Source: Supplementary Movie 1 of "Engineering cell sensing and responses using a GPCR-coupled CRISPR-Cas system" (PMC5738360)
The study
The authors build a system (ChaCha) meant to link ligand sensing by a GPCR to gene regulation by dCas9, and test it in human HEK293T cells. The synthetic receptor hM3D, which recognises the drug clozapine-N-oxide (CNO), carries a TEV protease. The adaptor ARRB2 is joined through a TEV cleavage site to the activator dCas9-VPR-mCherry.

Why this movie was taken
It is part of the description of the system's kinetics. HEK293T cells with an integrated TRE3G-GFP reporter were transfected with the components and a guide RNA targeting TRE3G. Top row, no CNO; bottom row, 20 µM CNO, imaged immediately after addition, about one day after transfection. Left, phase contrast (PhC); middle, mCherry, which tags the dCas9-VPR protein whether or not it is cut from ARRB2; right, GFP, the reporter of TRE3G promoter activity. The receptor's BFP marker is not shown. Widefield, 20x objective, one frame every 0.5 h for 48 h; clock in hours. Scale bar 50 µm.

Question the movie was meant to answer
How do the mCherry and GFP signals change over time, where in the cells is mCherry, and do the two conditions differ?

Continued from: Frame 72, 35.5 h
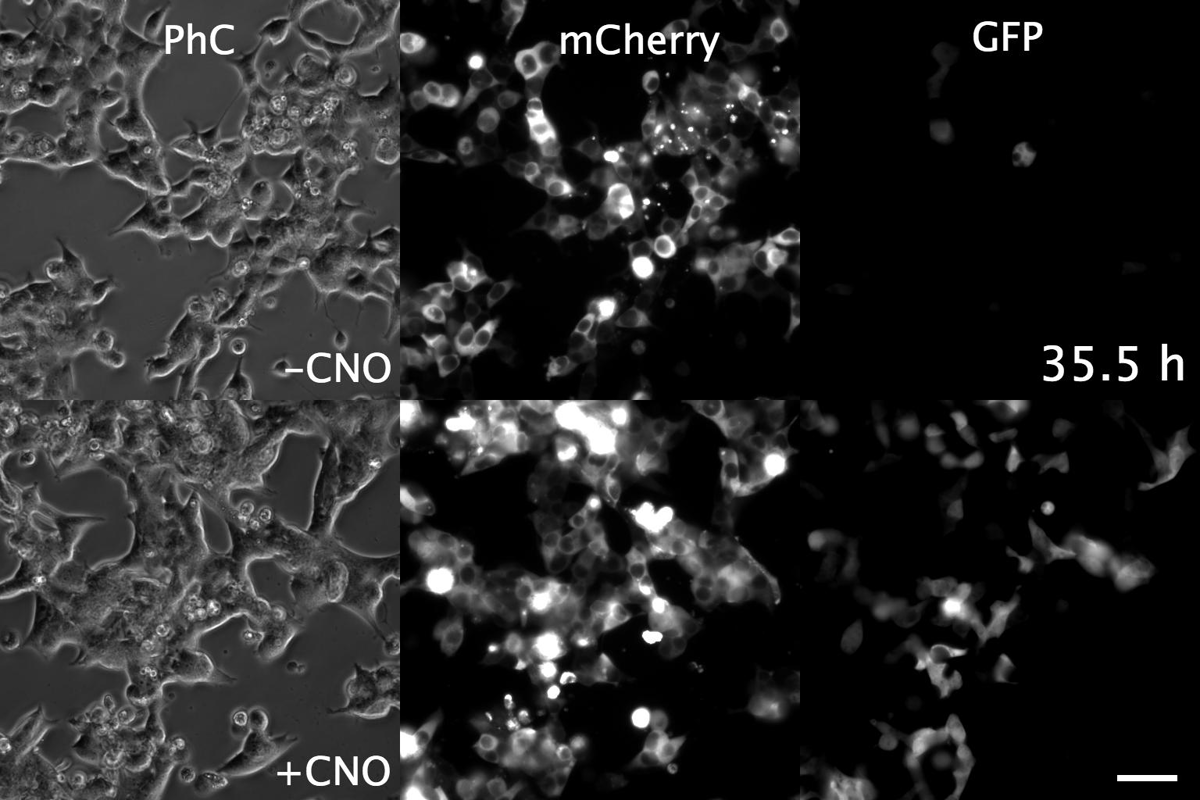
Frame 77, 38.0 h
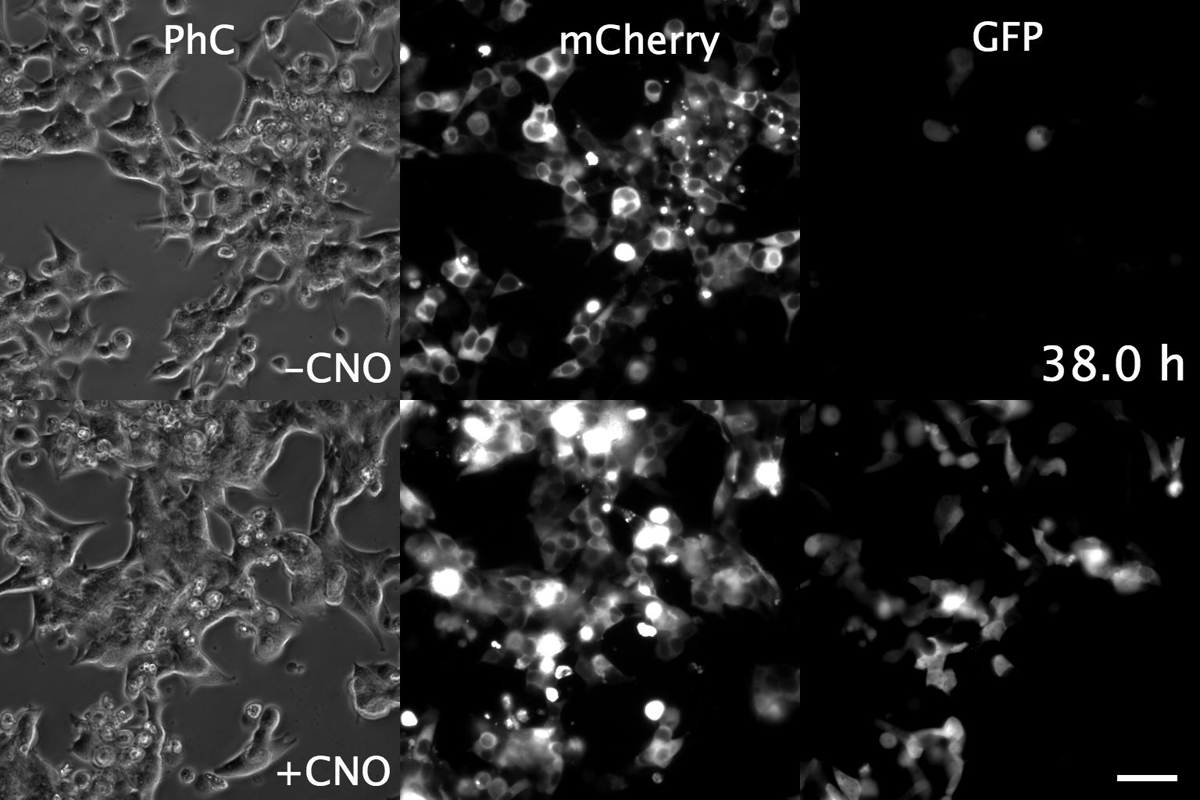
TRE3G output keeps rising under CNO, and far less in absolute terms in untreated cells. The treated cluster already forming a bright patch develops an intense core, probably from continued GFP synthesis, though cells stacking or rounding there would also concentrate the signal. Without drug, the upper pair and two neighbours stay clear and the pair still brightens; one cell pulls in and looks more compact, so its local brightness says little about new transcription. The earliest lower leak cell has faded from view. Nuclei that can be resolved in either condition still mostly exclude mCherry.

The treated GFP-positive cell that overlapped a saturated mCherry body now retracts. It narrows into thin processes, and at 36 h a bleb filled with intense GFP bulges beside the body. That fits a stressed or dying responder better than a healthy cell carrying an inert aggregate, though a neighbour's contribution cannot be excluded. The older small GFP body dims and blurs after 36 h and by 38 h appears to lie against a neighbouring GFP-positive cell, so such remains last for hours.

Untreated cells tighten their clumps further: the rounded gap narrows, while bare substrate widens below it.

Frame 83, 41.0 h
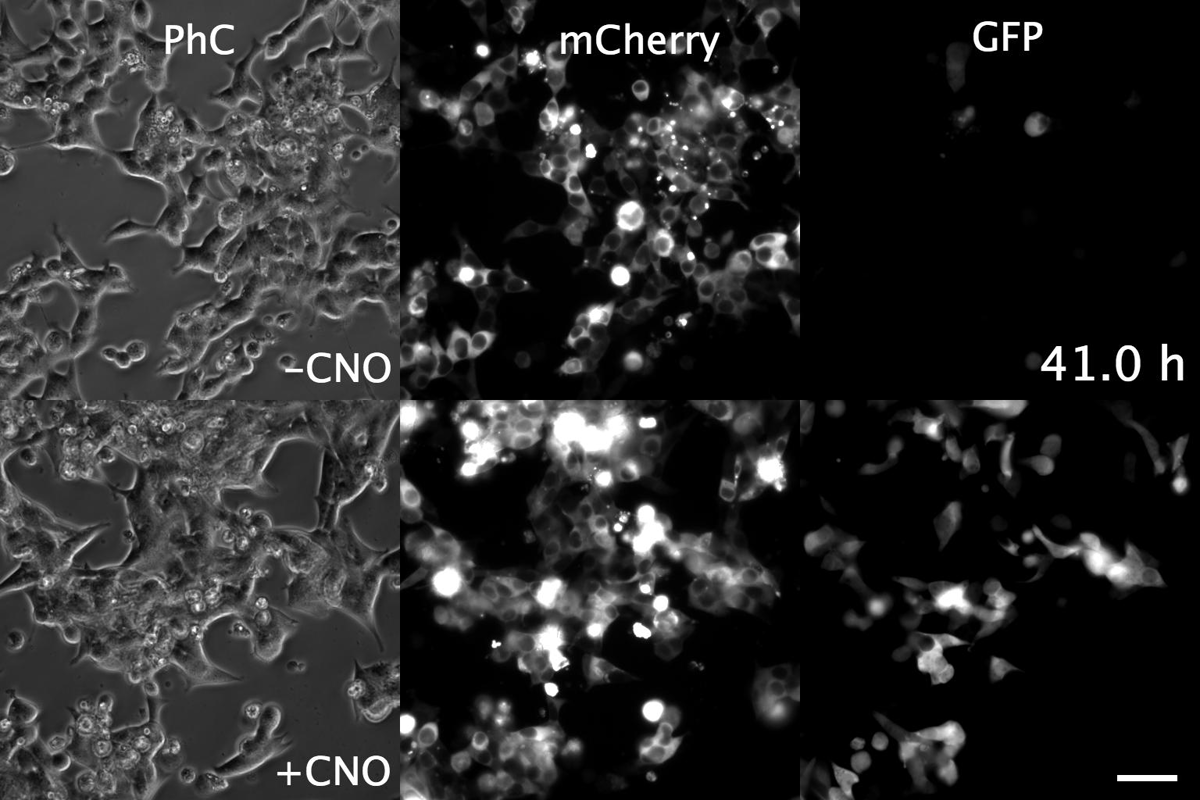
CNO-treated cells keep accumulating GFP, while the small untreated leak roughly holds its level although one of its stronger contributors collapses. This untreated cell had bright cytoplasmic mCherry and clear GFP. From 40 to 41 h its GFP condenses and breaks into specks, its remaining mCherry shrinks into the same clump, and phase contrast shows blebbed material there; the mCherry-rich neighbour with two dark nuclei stays intact. About a fifth of the GFP is lost, so this is probably death with partial leakage rather than promoter shutdown. GFP at any moment therefore reflects survival as well as TRE3G activity.

Other untreated cells replace it. A rounded, refractile cell at the lower edge has brightened in GFP since about 37.5 h. A very mCherry-rich cell, or tight pair, with two dark nuclei rounds up by 39.5 h, and faint GFP appears in it at 40.5–41 h. A curved dark area persists inside, so stress is likelier than mitosis.

In the treated field the central and right-hand clusters brighten and widen, and several rounded GFP-positive cells become visible at the lower edge, through fresh reporter output, rounding or movement into view. Where nuclei resolve, they still mostly exclude mCherry.

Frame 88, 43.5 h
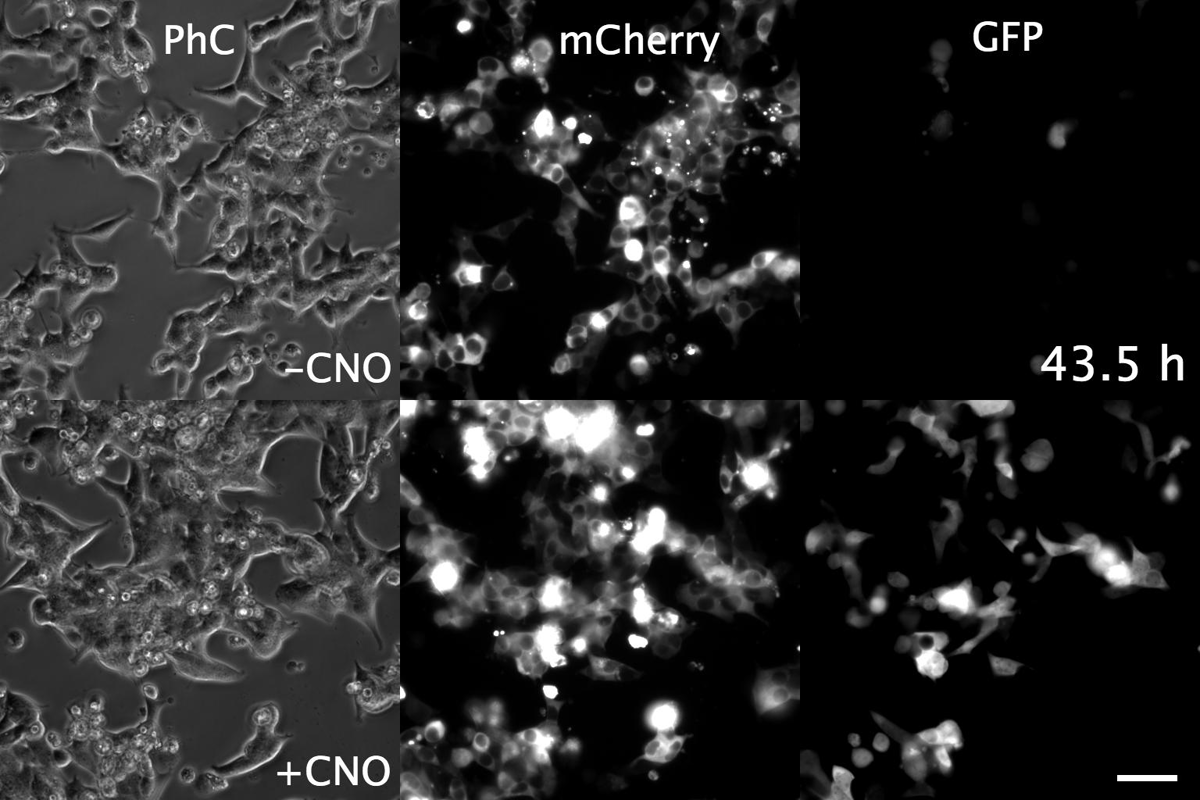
TRE3G output in the CNO-treated cells is slowing, not yet flat: summed GFP gains about 8%, mainly in the right-hand cluster and the one below the centre, while the central one holds. GFP synthesis is probably closer to balance with cell loss and dilution, though saturated cores hide part of any rise. The untreated leak also creeps up, but remains a small fraction of this. Its clearest cell becomes kidney-shaped and spreads without losing total GFP. Resolvable nuclei still mostly exclude mCherry.

The remains of the collapsed untreated cell keep shifting over its neighbour. That neighbour, bright around dark nuclei, looks irregular at 42.5–43 h, and at 43.5 h a saturated mCherry mass covers it. A GFP smear has the same outline, so dead material lying over a living cell is at least as likely as a second collapse. Probable apoptotic fragments drift over bare substrate nearby.

The large, rounded, very bright untreated cell remains undivided with a curved dark interior, which favours stress over mitosis. Its faint GFP rises steadily, so this overloaded cell has switched on TRE3G late.

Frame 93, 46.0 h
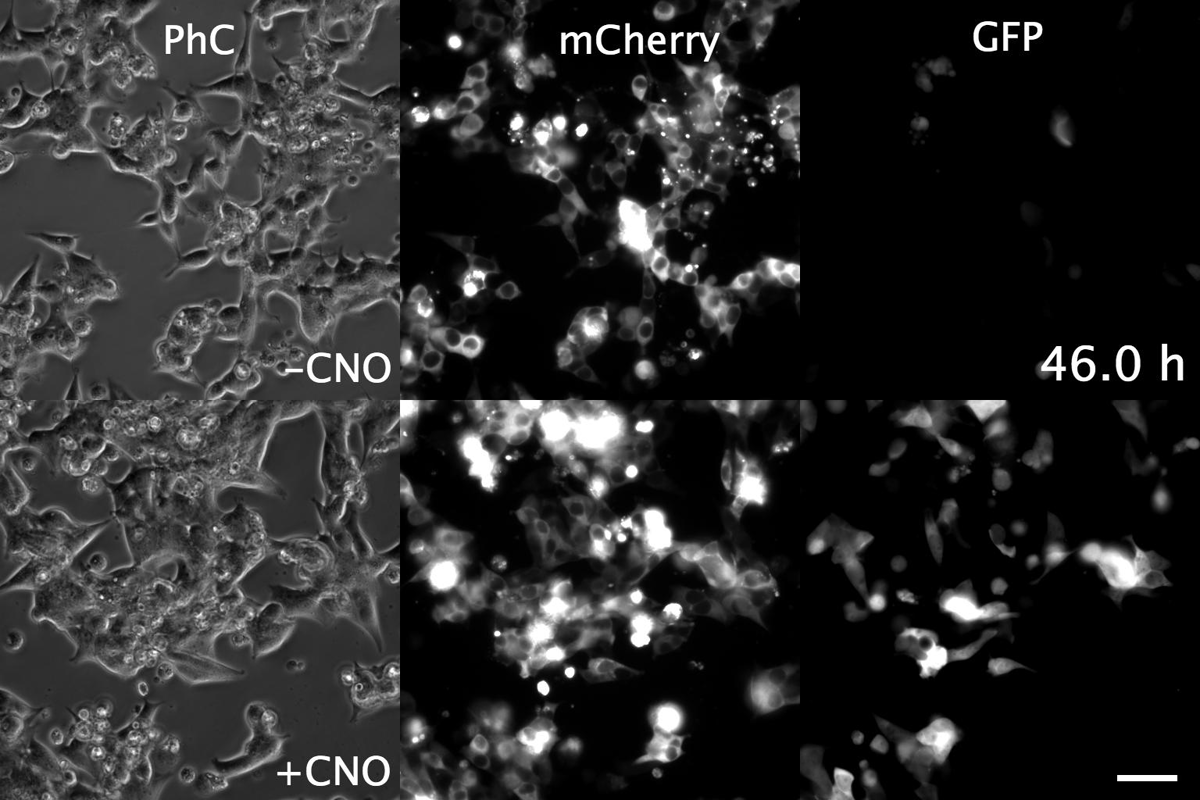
TRE3G output under CNO rises only slowly now: the right-hand cluster still brightens while other treated clusters hold or dim slightly and their cells send out or withdraw processes, so synthesis seems roughly balanced by dilution and cell loss. Some of that loss is visible. An elongated treated GFP-positive cell condenses into a bright clump at 46 h, within half an hour. The untreated leak persists rather than fading. Its clearest cell stretches into a crescent and dims by about a tenth, while faint cells appear toward the lower right. An upper pair becomes irregular and lobed by 46 h, perhaps another cell failing. Resolvable nuclei still mostly exclude mCherry in both conditions.

The saturated untreated mass of 43.5 h separates at 44 h. A compact body carrying GFP and mCherry moves off, with specks around it, and the neighbour reappears with a dark nucleus. The dead cell had been lying over a living one.

The large, bright, stressed untreated cell moves against its saturated neighbour, and by 46 h they form one irregular, refractile mass without dividing, which further disfavours mitosis. Its GFP keeps rising but stays faint for such extreme mCherry, suggesting that adaptor dose alone does not set the leak; receptor, guide RNA or cell health may limit it.

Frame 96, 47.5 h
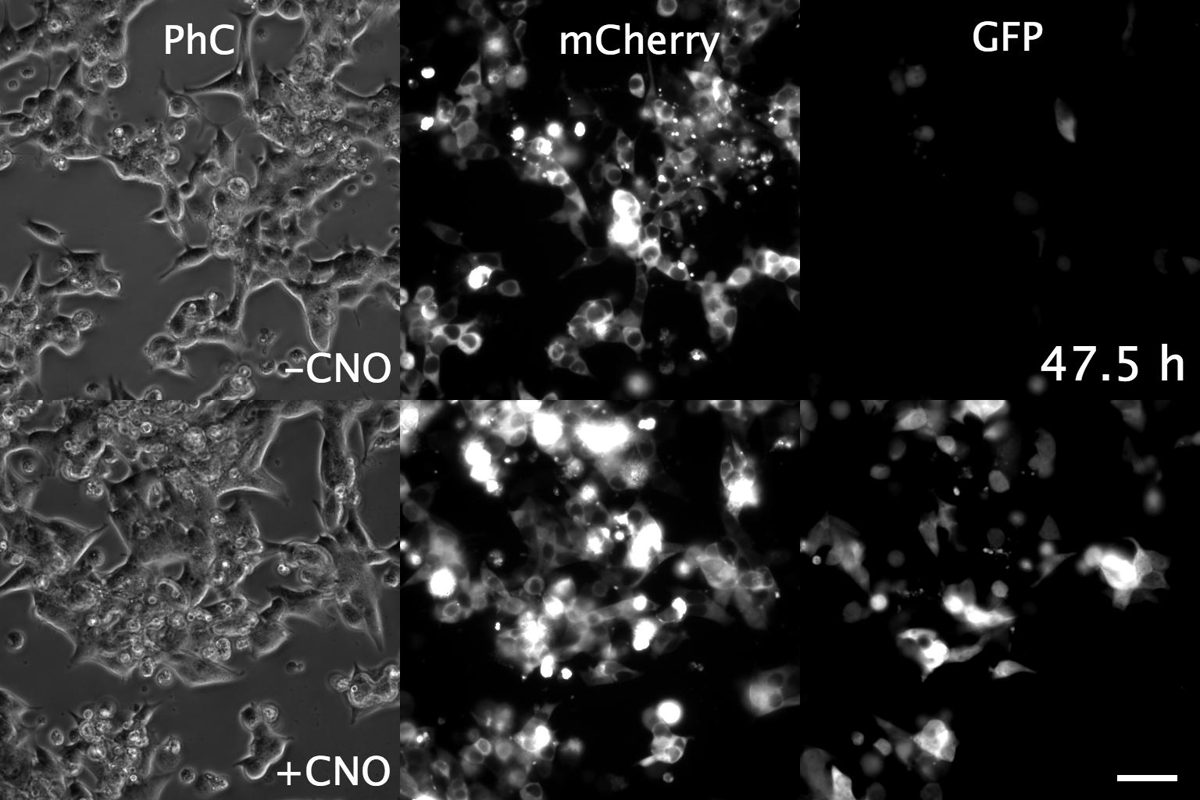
TRE3G output is near a ceiling under CNO but still edges upward, by a few per cent in 1.5 h; the bottom cluster dims slightly while others hold or brighten. Synthesis therefore only just outpaces dilution and cell loss. The untreated leak remains a few dim cells and also edges up. Its lobed upper pair becomes two smoother, rounder forms that slowly lose GFP, so their fate is open. Most resolvable nuclei still exclude mCherry in both conditions, leaving freed dCas9-VPR undetected as a bulk pool.

Dying cells are breaking down. In the treated field, a compact saturated mCherry body becomes a dimmer, granular cluster by 47 h, favouring a rupturing dead cell over an inert aggregate. Two GFP-positive responders fragment as well: the cell that clumped at 46 h breaks into specks, and a second, crescent-shaped one condenses at 46.5 h and follows by 47.5 h. A round, GFP-bearing untreated cell drifts and blurs, as if detaching.

The untreated mass was two abutting cells, not a merged one: they separate at 46.5 h, then touch again. The upper keeps a darker interior, and its GFP continues to rise.

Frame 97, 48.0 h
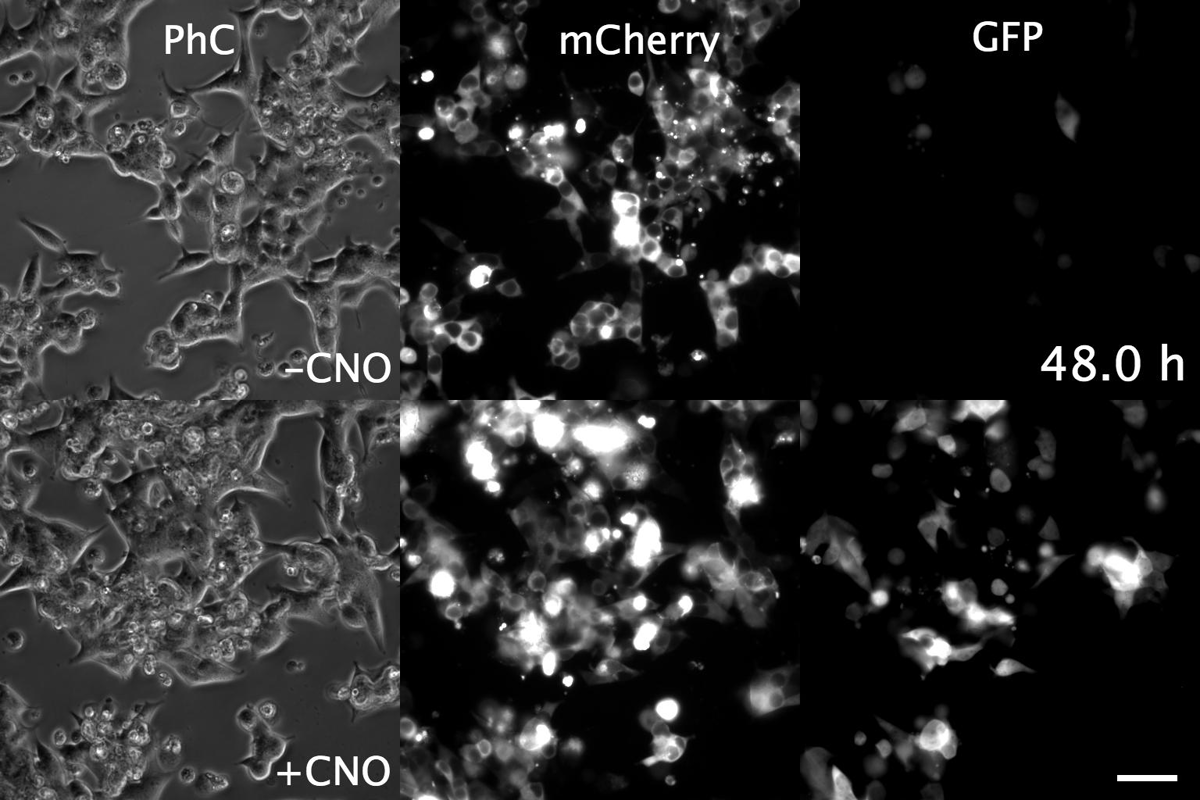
The relay ends with TRE3G output high in many CNO-treated cells and low in a few untreated ones, with no clear change in this last half hour. Treated GFP clusters keep their extent while individual cells shift shape, and the untreated leak remains about ten mostly dim cells and remnants. After 48 h, resolvable nuclei still mostly exclude mCherry in both conditions, clearly so in the untreated clumps. Activation therefore probably needs only a small freed pool of dCas9-VPR, hidden beneath abundant uncut fusion. Where mCherry is equally bright (middle range), GFP covers about 45% of cell area with CNO and 6% without, so higher adaptor level in the treated field explains little of the gap. This supports CNO-driven cutting, though receptor and guide RNA levels are unseen.

Dead material continues to clear. The blurred untreated body, which carried GFP, has almost vanished, supporting detachment, and the treated GFP specks have largely dispersed, while the granular mCherry cluster persists. The upper cell of the bright untreated pair still keeps a darker interior and has not divided.

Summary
In this relay, CNO-bound hM3D should recruit ARRB2, letting the receptor's TEV protease free dCas9-VPR-mCherry to activate TRE3G. At 0 h the HEK293T cells contain weak, mostly cytoplasmic mCherry and no visible GFP. mCherry then rises with or without drug, probably through continued synthesis from the plasmids, but faster with CNO from the first hours. Faint GFP appears at about 8–9 h in both conditions. By 18 h roughly twenty CNO-treated cells show it, against about one untreated cell. Treated output rises fastest between about 28 and 42 h, then slows without quite levelling off by 48 h. The untreated leak reaches about half a dozen cells by 32 h and keeps creeping up to 48 h, as some cells fade or collapse (one at 40–41 h) and others switch on late. Resolvable nuclei mostly exclude mCherry throughout, so a small freed pool probably suffices. In both conditions some cells condense into saturated mCherry bodies, and a few, including GFP-positive responders, visibly collapse or fragment.

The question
The movie answers this largely. Diffuse mCherry rises in both conditions until about 30 h, sooner and higher with CNO, then flattens while saturated bodies accumulate. It stays mainly cytoplasmic, with dark nuclei still resolvable at 18, 35.5 and 48 h; no bulk nuclear entry is visible with CNO. GFP differs clearly: many treated cells become bright, while untreated cells leak weakly. The treated cells hold more mCherry, but at equal, middle-range mCherry GFP still covers about 45% of cell area with CNO and 6% without (48 h), so adaptor dose explains little of the gap. Five further fields per condition from the same study agree: at 48 h mean GFP is about 15-fold higher with CNO and mCherry about 1.7-fold higher. The exact ratios are uncertain because faint GFP is cut off by the display and bright signals saturate. Cutting is never seen directly, since mCherry marks cut and uncut protein alike.

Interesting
TRE3G switches on without visible nuclear mCherry. A few freed activators may suffice, or intact fusion may enter nuclei at low levels. I am confident of the pattern, not the cause. Fractionation with blots for cut protein, and a mutated cleavage site, would separate these.

CNO-treated cells gain more mCherry from an equal start, here and in all five further fields. Receptor signalling may boost plasmid expression or stabilise the adaptor, or the wells may differ. I am confident of the difference, unsure of its cause. CNO given to cells with mCherry alone, with and without the receptor, would test it.

Bright mCherry does not guarantee GFP: a very bright untreated cell first shows GFP at about 41 h and is still faint at 48 h. Receptor, guide RNA or cell health may limit output. I am moderately sure. Tracking single cells with receptor-BFP and a guide RNA marker would test it.

Saturated bodies form with and without drug, and some cells with high mCherry collapse (untreated, 34–35.5 h), suggesting overexpression toxicity or aggregation. They are commoner with CNO, but so is mCherry. I am fairly sure that some cells die, unsure why. Caspase and membrane-integrity dyes across plasmid doses, with CNO given to cells lacking the receptor, would help.

